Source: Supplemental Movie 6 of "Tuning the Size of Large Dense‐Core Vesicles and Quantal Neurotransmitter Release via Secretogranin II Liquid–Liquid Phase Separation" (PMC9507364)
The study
The authors ask what sets the size of large dense-core vesicles in neuroendocrine cells. They study SgII as purified protein, in cell lines and in mouse adrenal chromaffin cells.

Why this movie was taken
It is a photobleaching (FRAP) test of SgII in living cells. HEK293A cells were transfected with SgII 31-617 tagged with mCherry. This version lacks the signal peptide (amino acids 1-30) that sorts SgII into vesicles, and was made to keep the protein in the cytosol, at about neutral pH. Red is mCherry, so it shows where the tagged SgII is; the legend calls the bright red bodies SgII granular structures. Single panel, confocal fluorescence. A laser bleaches a granular structure at 10 s. A red arrow in the first frame points to one large red body; the legend does not explain the arrow, but it probably marks the bleaching target. The printed clock runs from 0 to 600 s, about 2 s per distinct frame (frames appear to be duplicated). Scale bar 10 µm.

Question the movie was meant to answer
What happens over time to the mCherry signal of a granular structure after it is bleached, and how does it compare with unbleached ones in the same field?

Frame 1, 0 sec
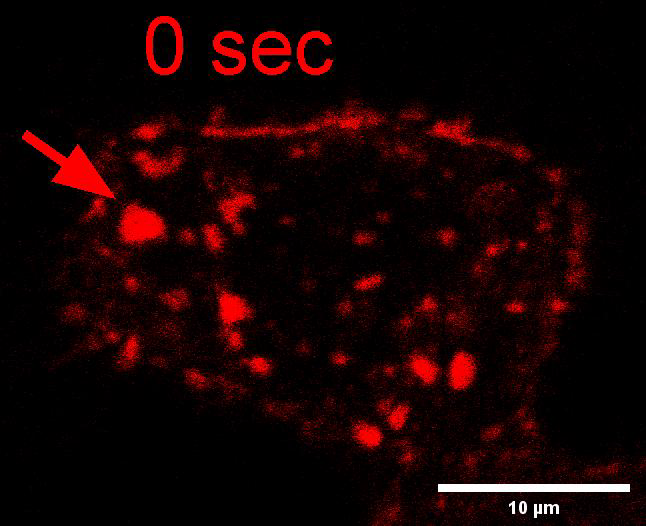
SgII is an acidic, calcium-binding granin. In neuroendocrine cells its signal peptide sends it into the ER and Golgi, where granins are known to gather in the mildly acidic, calcium-rich trans-Golgi lumen and help build the dense core of secretory vesicles. This HEK293A cell makes SgII without that peptide, so the protein should stay in near-neutral cytosol and any assembly there would have to occur without vesicle sorting or an acidic lumen.

Before bleaching, SgII-mCherry is already concentrated in many separate bodies, from submicron spots to the arrowed one, about 2 µm across, with only faint signal between them. Some bodies are compact and rounded, as condensates would be, but others are irregular or crescent-shaped, and a strip of signal follows one cell edge. The protein is therefore unevenly distributed, but shape alone cannot separate liquid droplets from gels, solid aggregates or material enclosed in membrane, such as lysosomes, where mCherry survives well.

Bleaching will destroy fluorescence without removing the protein. If SgII exchanges with an unbleached cytosolic pool, signal should return; if it is locked in place or walled off, the body should stay dark. Unbleached neighbours will report imaging fade and drift. The largest bodies look saturated, so small changes in them could be hidden.

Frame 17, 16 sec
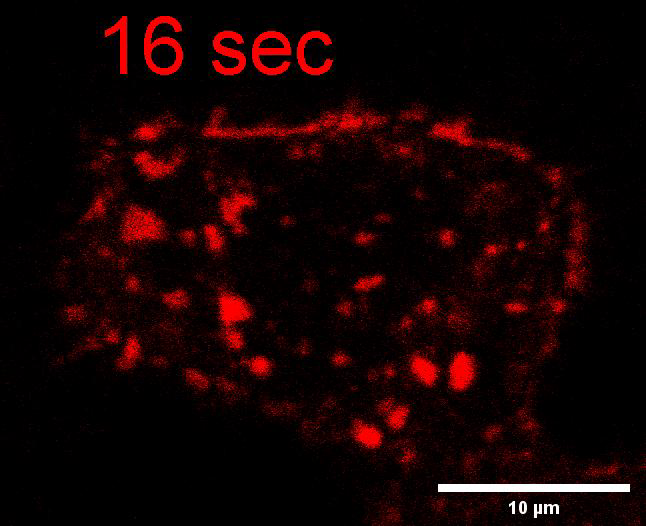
The bleaching laser is destroying mCherry in the arrowed SgII body, which confirms it as the target. The body is still saturated at 4 s, begins to weaken at about 6 s and then loses signal in every scan, so that by 16 s at least a quarter of its starting brightness is gone. Its place and general outline hold, and unbleached bodies keep their brightness, so focus drift or general imaging fade is unlikely. Dissolution is also unlikely, since it should shrink or blur the body. The SgII is probably still there, with part of its tag dark.

The loss is gradual and starts a little before the stated 10 s, so bleaching was probably spread over several scans. Saturation at the start hides how much was really lost. The dimming covers the whole body, perhaps slightly deeper on the side facing the cell margin, with no sharp bleached spot, so internal mixing cannot be judged well. The body is still dimming at 16 s, so nothing can yet be said about whether SgII exchanges with the cytosol.

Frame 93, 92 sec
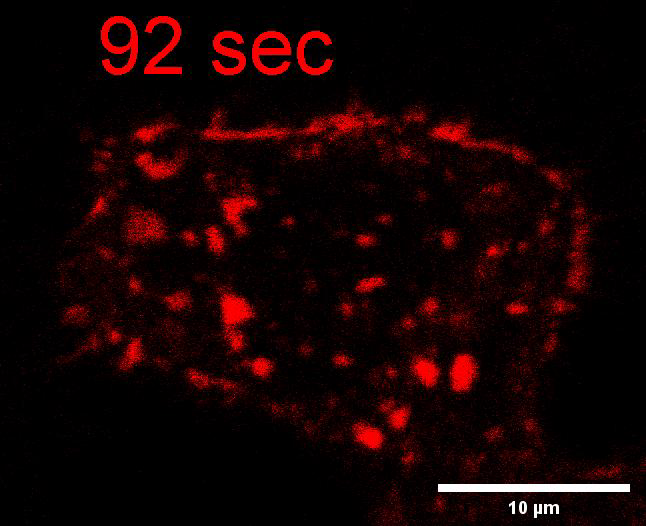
The targeted SgII body loses mCherry until about 54 s, when it is down to about 40% of its starting brightness, and then starts slowly to gain it back. By 92 s it has climbed to roughly half of the start, while keeping its size and place. Because the start was saturated, the true loss was larger. Unbleached bodies hold their brightness throughout, so imaging fade cannot explain the loss. Signal along the cell edges is about the same at 54 and 92 s, so a shift in focus is a poor explanation for the gain. Bleaching probably continued until about 54 s, and recovery begins almost as soon as it ends.

The likely reading is that fluorescent SgII is entering slowly and replacing bleached molecules. It could come from the faint cytosolic pool, or from less-bleached parts of the same body above or below the optical section. The pace is too slow for free diffusion of a protein through a body this small, so binding inside the body, a slow step at its surface or a scarce free pool probably limits it.

The other bodies hardly move, and close pairs stay separate. The crescent partly encircles a round unlabelled space, so some SgII may lie around a vacuole.

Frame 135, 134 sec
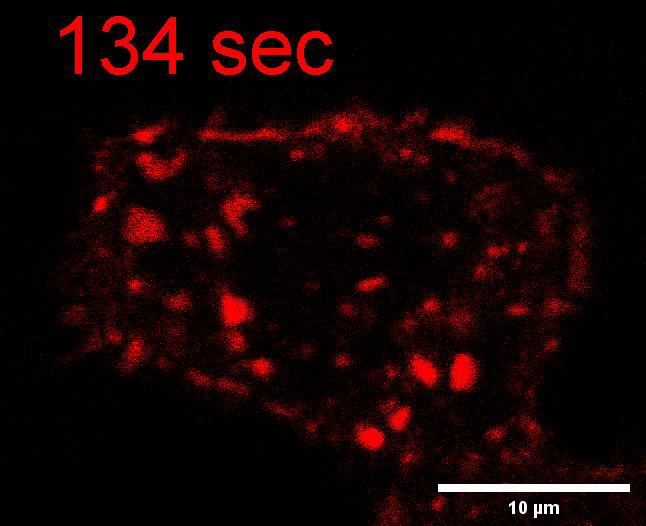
The bleached SgII body goes on gaining fluorescence, as slow exchange would produce. It rises gradually from about half of its starting brightness at 92 s to about 55% at 128 s, while the cell edges and unbleached bodies barely change. It then jumps to about 65% within 6 s, by 134 s. That last jump is too sudden for exchange at this pace and comes just as signal along the cell edges weakens and several other bodies change outline. A slight movement of the cell through the optical section probably adds it on top of the slower gain.

The brightening spreads through the whole body, with no bright rim moving inward. That fits SgII entering slowly and mixing inside, though fine gradients could be lost in a body about 2 µm wide. Unbleached bodies that are not saturated do not brighten alongside it, so the gradual rise belongs to the bleached body. The large unbleached bodies stay bright and separate, with no fusion. The crescent still borders its unlabelled space, consistent with SgII around a vacuole, though its enclosure is unproven.

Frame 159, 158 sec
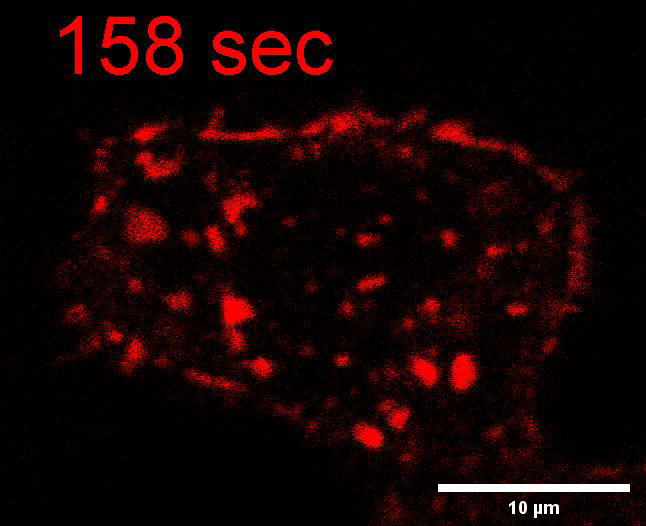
The bleached SgII body gives back the sudden part of its gain but keeps the slow part. It stays fuller to about 142 s, then slips back by 154-158 s to about 60% of its starting brightness. That is still well above its low at 54 s and above its level at 92 s, when the cell edges were about as bright as they are now. Comparing moments with similar edge signal roughly cancels the focus swing, and the comparison supports a real return of fluorescence.

As the body dips, the strips along the cell edges strengthen again, the reverse of the earlier change, so the cell has probably shifted slightly through the optical section and back. About 100 s after bleaching ended, roughly a third of the visible loss has returned, at most, because saturation hides the true starting level. Exchange with other fluorescent SgII is therefore likely but slow, and much bleached protein remains in place. The large unbleached bodies remain bright and separate. Short-term shape changes in the crescent and other irregular bodies are probably sectioning effects.

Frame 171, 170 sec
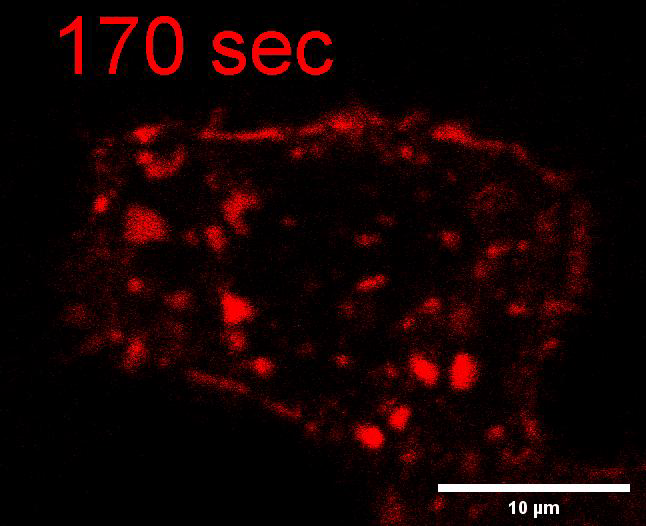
The bleached SgII body brightens again, from about 60% of its starting level at 158 s to nearly 70% at 170 s, while its outline and position hold. As at 134 s, much of this quick gain comes while signal weakens along the cell edges, most clearly on the side away from the target, and the crescent opens wider around its dark space. The cell has therefore probably shifted again through the optical section. With the swing allowed for, the body still ends somewhat brighter, in line with the slow return of fluorescent SgII seen since about 54 s.

The gain is spread through the body, as expected if incoming SgII mixes inside faster than it enters, although a change of slice would look the same. The largest unbleached bodies stay bright, separate and in place. Their saturation could hide the modest focus effect seen in the dimmer target.

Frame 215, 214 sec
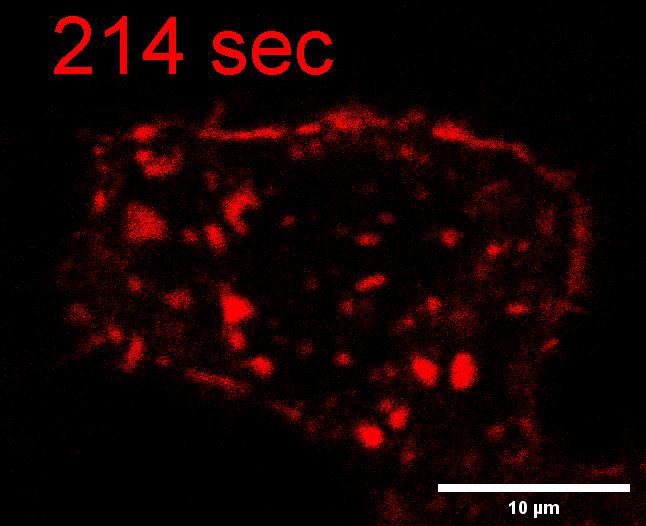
The bleached SgII body holds its recovered fluorescence but adds little in this interval. It stays close to 70% of its starting brightness, a little fuller from about 192 to 208 s, and at 214 s is near its 170 s level with its outline kept. By then the cell edges are clearly brighter than at 170 s, a state in which the target usually dims. Equal brightness in that less favourable slice suggests that a little more fluorescent SgII has returned. At 214 s the target far exceeds its level at 92 s, when the edges were similarly bright, so slow exchange remains the best reading.

An irregular unbleached body near the target still curves around a dark space like a hook, as it did at the start. SgII wrapping a vacuole would give this shape, and so would sectioning. A thin projection from the cell margin near the crescent has been present from the start and is slightly longer now, about 1.6 µm, and clearer than at 170 s. It is probably a filopodium or retraction fibre. The large bodies stay bright, separate and in place.

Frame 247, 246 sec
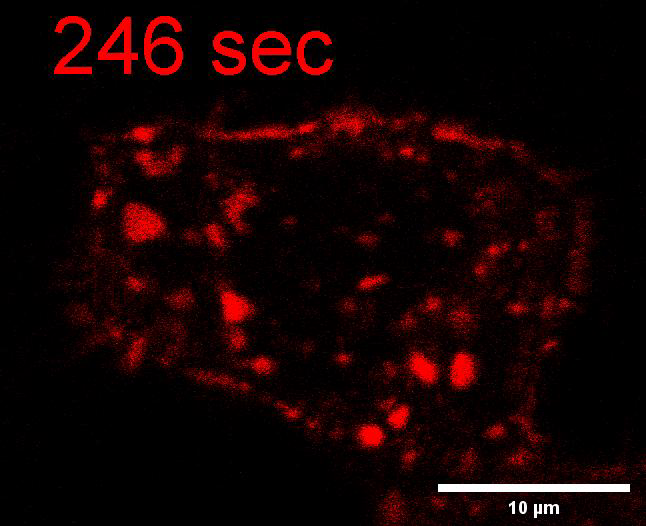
The bleached SgII body gains more fluorescence, partly through continuing recovery and partly through a shift in focus. It dips to about 65% of its starting brightness near 222 s, then fills in from 230 s and reaches nearly 80% by 246 s. The far cell edge, the hook-shaped body and the filopodium-like projection weaken over the same seconds, so the cell has probably moved through the optical section again and exaggerated the rise. The low points are nevertheless rising: the dip near 222 s is brighter than the one near 156 s, and both lie far above the low at 54 s. That stepwise rise of the minima is what slow replacement of bleached SgII predicts.

The gain covers the whole body without a rim-first pattern, so any slow step probably lies in supply or entry rather than in mixing, though limited resolution could hide a gradient. Recovery of mCherry itself from a dark state is an unlikely source, because in other work the reversible dark state of mCherry recovers in about a millisecond (PMC13034455), not minutes; longer-lived states are not excluded. The large unbleached bodies stay separate and bright.

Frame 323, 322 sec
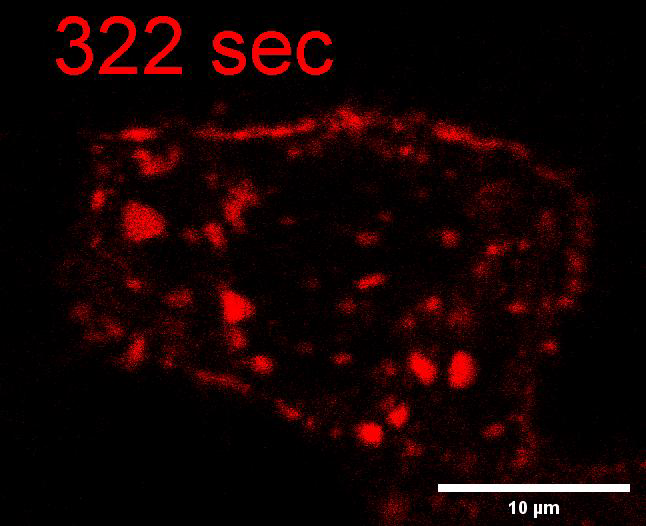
The bleached SgII body keeps its regained fluorescence, but recovery is now slowing. It dips slightly around 272 s, fills in by about 284-296 s, and at 322 s is about 80% as bright as at the start, close to its 246 s level. The edges are stronger at 322 s than at 246 s, so the focus was less favourable and a small further gain probably lies beneath the equal values. The dip near 274 s is also brighter than the one at 222 s. The curve of an exchanging body flattens in this way as its mobile fraction fills.

Roughly two thirds of the visible loss has now returned. This is an upper limit, because the saturated start hides how bright the body really was. It still looks grainier than the saturated unbleached bodies, so some SgII is probably not replaced.

The target keeps its angular outline, the crescent stays open around its dark space, and neighbouring bodies stay separate. Slow exchange together with these persistent shapes fits a viscous or gel-like assembly better than a freely flowing droplet. Signal along the far cell edge becomes more beaded by 322 s, probably because the margin moves or is sectioned differently.

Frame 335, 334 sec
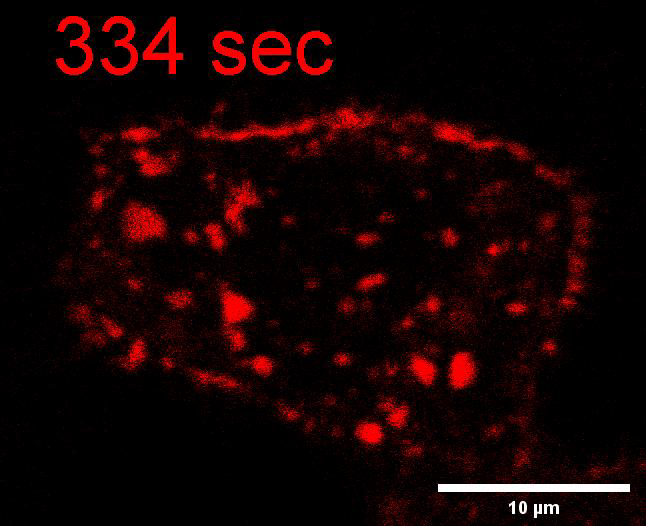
The bleached SgII body dips without losing its recovery. It stays fairly full to about 326 s, then turns grainier, and at 334 s is about three quarters as bright as at the start, with a more ragged margin. Over the same seconds signal along the far cell edge strengthens and joins up, and several small bodies sharpen. These changes in opposite directions fit another slight shift of the cell through the optical section, the same pairing seen in earlier swings.

Even in this dip the target is almost twice as bright as at 54 s. It also clearly exceeds its brightness at 92, 158 and 224 s, when the far edge was about equally strong. The regained fluorescence is therefore real and not a product of focus. SgII leaving the body is unlikely, because its size and place hold. The large unbleached bodies remain bright and separate, but their saturation could hide a similar small dip.

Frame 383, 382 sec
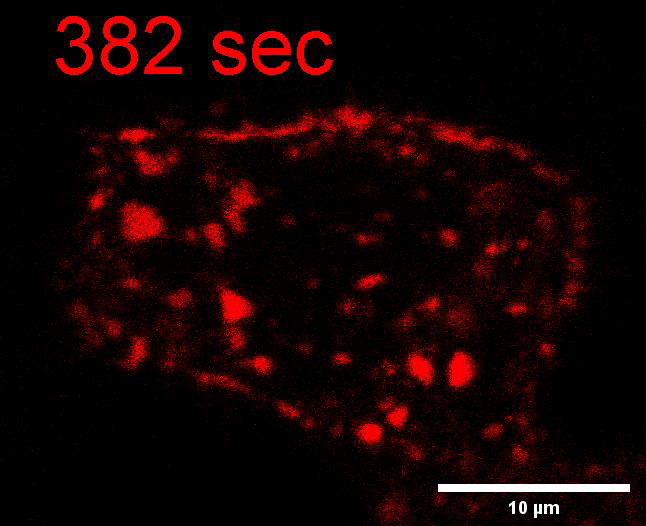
The bleached SgII body returns to a high level and is now close to a plateau. It stays grainy through about 358 s, starts to fill by 366 s, and at 382 s has just over 80% of its starting brightness, with the same angular outline. As it brightens, signal along the far cell edge weakens and breaks up, and several small interior bodies dim, the pairing expected if the cell shifts slightly through the optical section. Most of this rise is therefore probably a focus swing on top of a recovery that has nearly finished.

The target stays dimmer and grainier than the saturated triangular body nearby, so a fraction of its SgII probably does not exchange on this time scale. Further entry may also be limited by the small fluorescent pool. The closely spaced bright bodies remain separate, and neither they nor the target round up. Slow exchange without rounding favours a viscous or gel-like assembly over a freely flowing droplet.

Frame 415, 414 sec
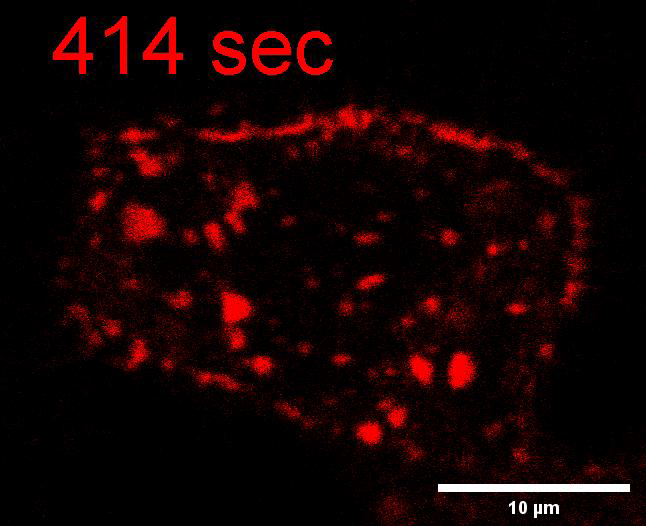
The bleached SgII body holds its recovered fluorescence and shows little further net gain. It keeps roughly its 382 s level to about 404 s, then turns slightly grainier by 408-414 s without changing size or place. As it dips, the far cell edge becomes brighter and more continuous, several small interior bodies sharpen, and one arm of the crescent fades. Gains and losses at scattered sites again suggest that the cell shifted slightly through the optical section, rather than SgII leaving the target.

At 414 s the target is still about twice as bright as at 54 s, so its recovery persists through the dip. It remains below the saturated triangular body, consistent with a fraction of SgII that is not replaced. The bridge within the hook-shaped body near the target is thinning, so that two lobes stand out. This could be slow separation of two adhering units, or a tilt through the section. The close large pairs stay separate and keep their shapes.

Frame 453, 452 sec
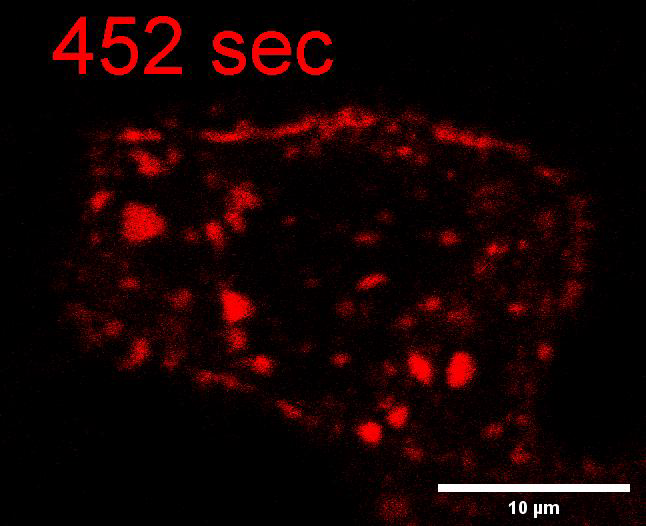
The bleached SgII body stays on its recovery plateau, with small swings. It fluctuates through 446 s, then looks fuller and brighter at 452 s, at about 84% of its starting level, while keeping its angular outline and position. This late gain comes within about 6 s, as signal along the far cell edge weakens and breaks up and several small interior bodies dim. That fits a slight shift of the cell through the optical section better than a burst of exchange.

About 400 s after bleaching ended, slow replacement of SgII has largely run its course, with up to about two thirds of the visible loss regained and a remainder still missing. The saturated start means that the true recovered fraction is smaller. The target keeps a grainy margin, unlike the saturated triangular body. The closely spaced bright pairs stay separate and do not round up together, which argues against freely flowing droplets but does not by itself identify the material.

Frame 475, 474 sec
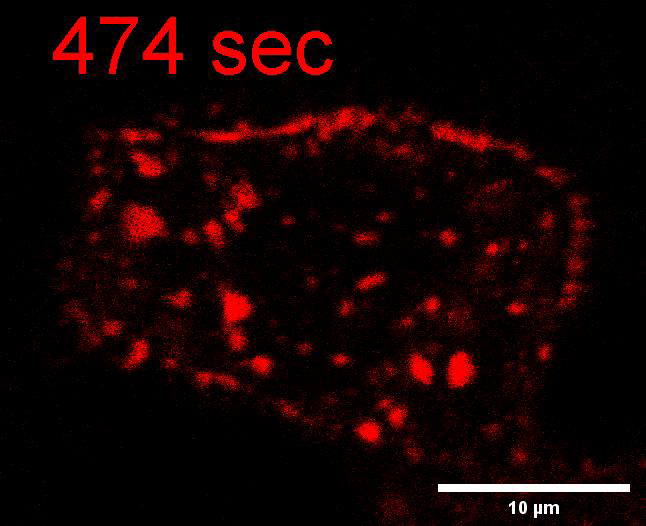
The bleached SgII body gives back the brief gain it showed at 452 s but remains on its recovery plateau. It turns gradually grainier from about 460 s and at 474 s has a little under 80% of its starting brightness, while its place and angular outline hold. Over the same seconds the far cell edge strengthens into a row of distinct beads and several small interior bodies sharpen. This is the opposite of the 452 s change and again fits a slight shift of the cell through the optical section. SgII leaving the target would not explain the gains elsewhere.

The target is still about twice as bright as at 54 s, so the fluorescence that returned has lasted. The beads at the far edge suggest that SgII there sits in separate small assemblies or membrane-bound compartments near the cell surface, rather than in a continuous layer. The bridge in the hook-shaped body has thinned further, leaving two nearly separate lobes. The large unbleached bodies stay bright, and the close pairs remain unfused.

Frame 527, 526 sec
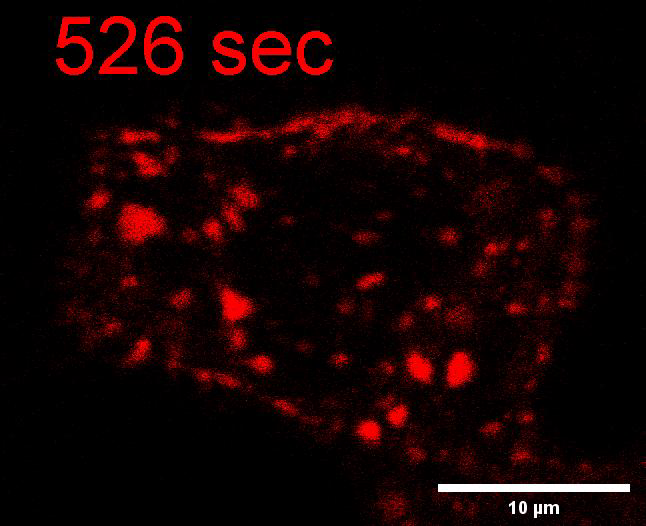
The bleached SgII body swings within its recovery plateau. It looks fuller at 492 s, slips a little by 500 s, then fills in to 526 s, when it has about 84% of its starting brightness, with its place and angular outline roughly kept. As it does, the beads along the far cell edge fade and blur, the long strip along the adjoining edge weakens, and several interior bodies dim. A slight shift of the cell through the optical section explains both directions of change; with that allowed for, the target neither gains nor loses.

The target therefore seems to have reached a steady level below the still-saturated triangular body. Either part of its SgII is immobile, or bleached molecules now make up part of the pool it exchanges with, so that full recovery is not possible. The small bodies beside the target, once parts of a hook, are now seen as distinct spots. The two large bright bodies lying side by side remain separate, as expected for material that does not flow together readily.

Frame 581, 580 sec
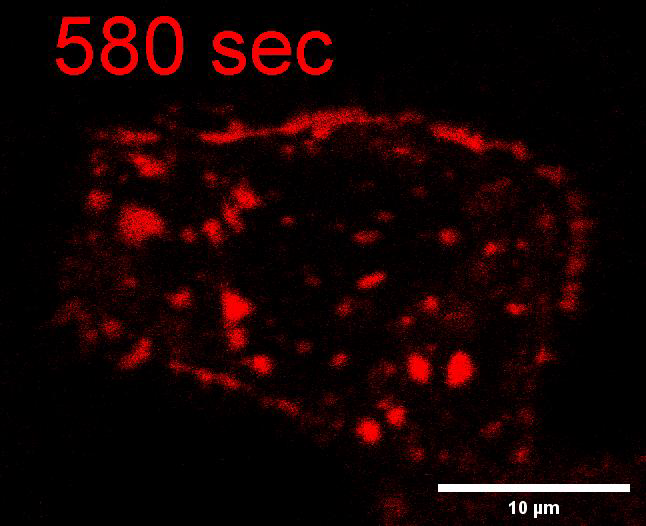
The bleached SgII body keeps its partial recovery and ends this interval slightly dimmer because of another swing. It dips around 536-544 s, is full again by about 552-572 s, then is grainier at 580 s, at just under 80% of its starting brightness, with its place kept. As it dims, the far cell edge sharpens into a row of beads and the long strips along the margins strengthen. Gains elsewhere again fit a slight shift of the cell through the optical section better than loss of SgII from the target.

More than 520 s after bleaching ended, the target still has about twice its brightness at 54 s, but has not regained the level of the saturated triangular body. Replacement of bleached SgII is therefore slow and apparently incomplete. The two large side-by-side bodies stay separate. Recovery argues against a wholly inert or sealed body, although SgII moving in from less-bleached depths of the same body would also brighten it.

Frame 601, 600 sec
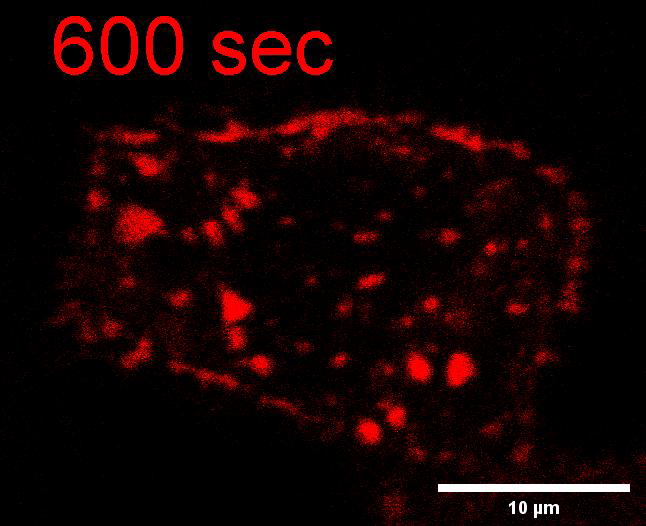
The bleached SgII body ends the movie partly recovered. From 580 to 600 s it holds about 80% of its starting brightness, twice the low at 54 s, with only small fluctuations, while the triangular body and the side-by-side pair remain saturated. Most of the gain came in the first few minutes after bleaching, with a half-time of roughly 75 s, and the later level is nearly flat. Up to about two thirds of the visible loss returned. The true fraction is lower, because saturation hides how bright the body was at the start.

The small bodies beside the target remain distinct spots, and the target has become more pointed at one end. Several small bodies and parts of the cell edge are slightly dimmer than earlier, from focus or imaging fade.

SgII lacking its signal peptide thus persists in separate bodies and appears to exchange slowly. A viscous or gel-like condensate with an immobile fraction would explain this, and so would SgII binding to clustered sites, which recovery of a whole body cannot exclude (PMC9758202). Exchange from outside makes a sealed membrane compartment less likely. A membrane marker and bleaching half of one body would help separate these.

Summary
SgII is an acidic, calcium-binding granin that normally condenses in the trans-Golgi lumen. Without its signal peptide, SgII-mCherry still forms separate bodies in this HEK293A cell, with little signal between them (0 s). Bleaching dims the arrowed body from about 6 s to about 54 s, to roughly 40% of its starting brightness, while unbleached bodies stay bright.

Fluorescence then returns slowly. The body reaches about half of its starting level at 92 s, 55% at 128 s, nearly 70% at 170 s, nearly 80% at 246 s, and 75-85% from about 300 s to the end. Swings of a few seconds to tens of seconds ride on this rise, usually opposite to signal at the cell edges, as expected if the cell shifts through the optical section. They do not create the rise: at moments with equally bright edges (92, 158, 224 and 334 s) the target is brighter each time. The body brightens throughout rather than from its rim, and close large pairs never fuse.

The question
The bleached SgII granule loses much of its mCherry signal and then regains part of it, with a half-time of roughly 75 s and a plateau by about 300-400 s. Up to two thirds of the visible loss returns. Saturation before bleaching hides the true start, so the real fraction is smaller. Unbleached granules show no such rise: unsaturated ones stay level or fade slightly, and the largest remain saturated, which could hide small losses. The purified droplets in the study's other bleaching movie also refill slowly and partly, over about ten minutes.

The movie thus shows slow, incomplete recovery and makes a wholly inert or sealed body unlikely. It cannot tell entry of SgII from the cytosol from redistribution out of less-bleached depths of the same body. In other work the pace of condensate exchange can be set by the dilute pool, by mixing inside or by the interface (PMC11424094), and whole-body recovery alone does not prove liquid phase separation (PMC9758202).

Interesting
1. One SgII body forms a crescent around a dark space at 0 and 158 s, but one arm fades gradually and the body is more compact at 452 and 600 s. SgII may coat or lie inside a vacuole, such as a lysosome, that shrinks or moves. Confidence is low, because sectioning could do this. Z-stacks with LAMP1 and membrane markers would test it.

2. SgII forms strips and beads along the cell margins throughout. It may associate with the plasma membrane or with compartments beneath it. The location is fairly certain, but the cause is not. A membrane dye, TIRF, an mCherry-only control and electron microscopy would help.

3. A hook-shaped body near the target at 0 s becomes two lobes whose bridge thins between about 330 and 526 s, whereas the close large pairs never fuse. It could be a cluster of adhesive or membrane-bound units loosening. Confidence is low for separation and moderate for lack of fusion. Fast 3D imaging and bleaching half a body would test this.

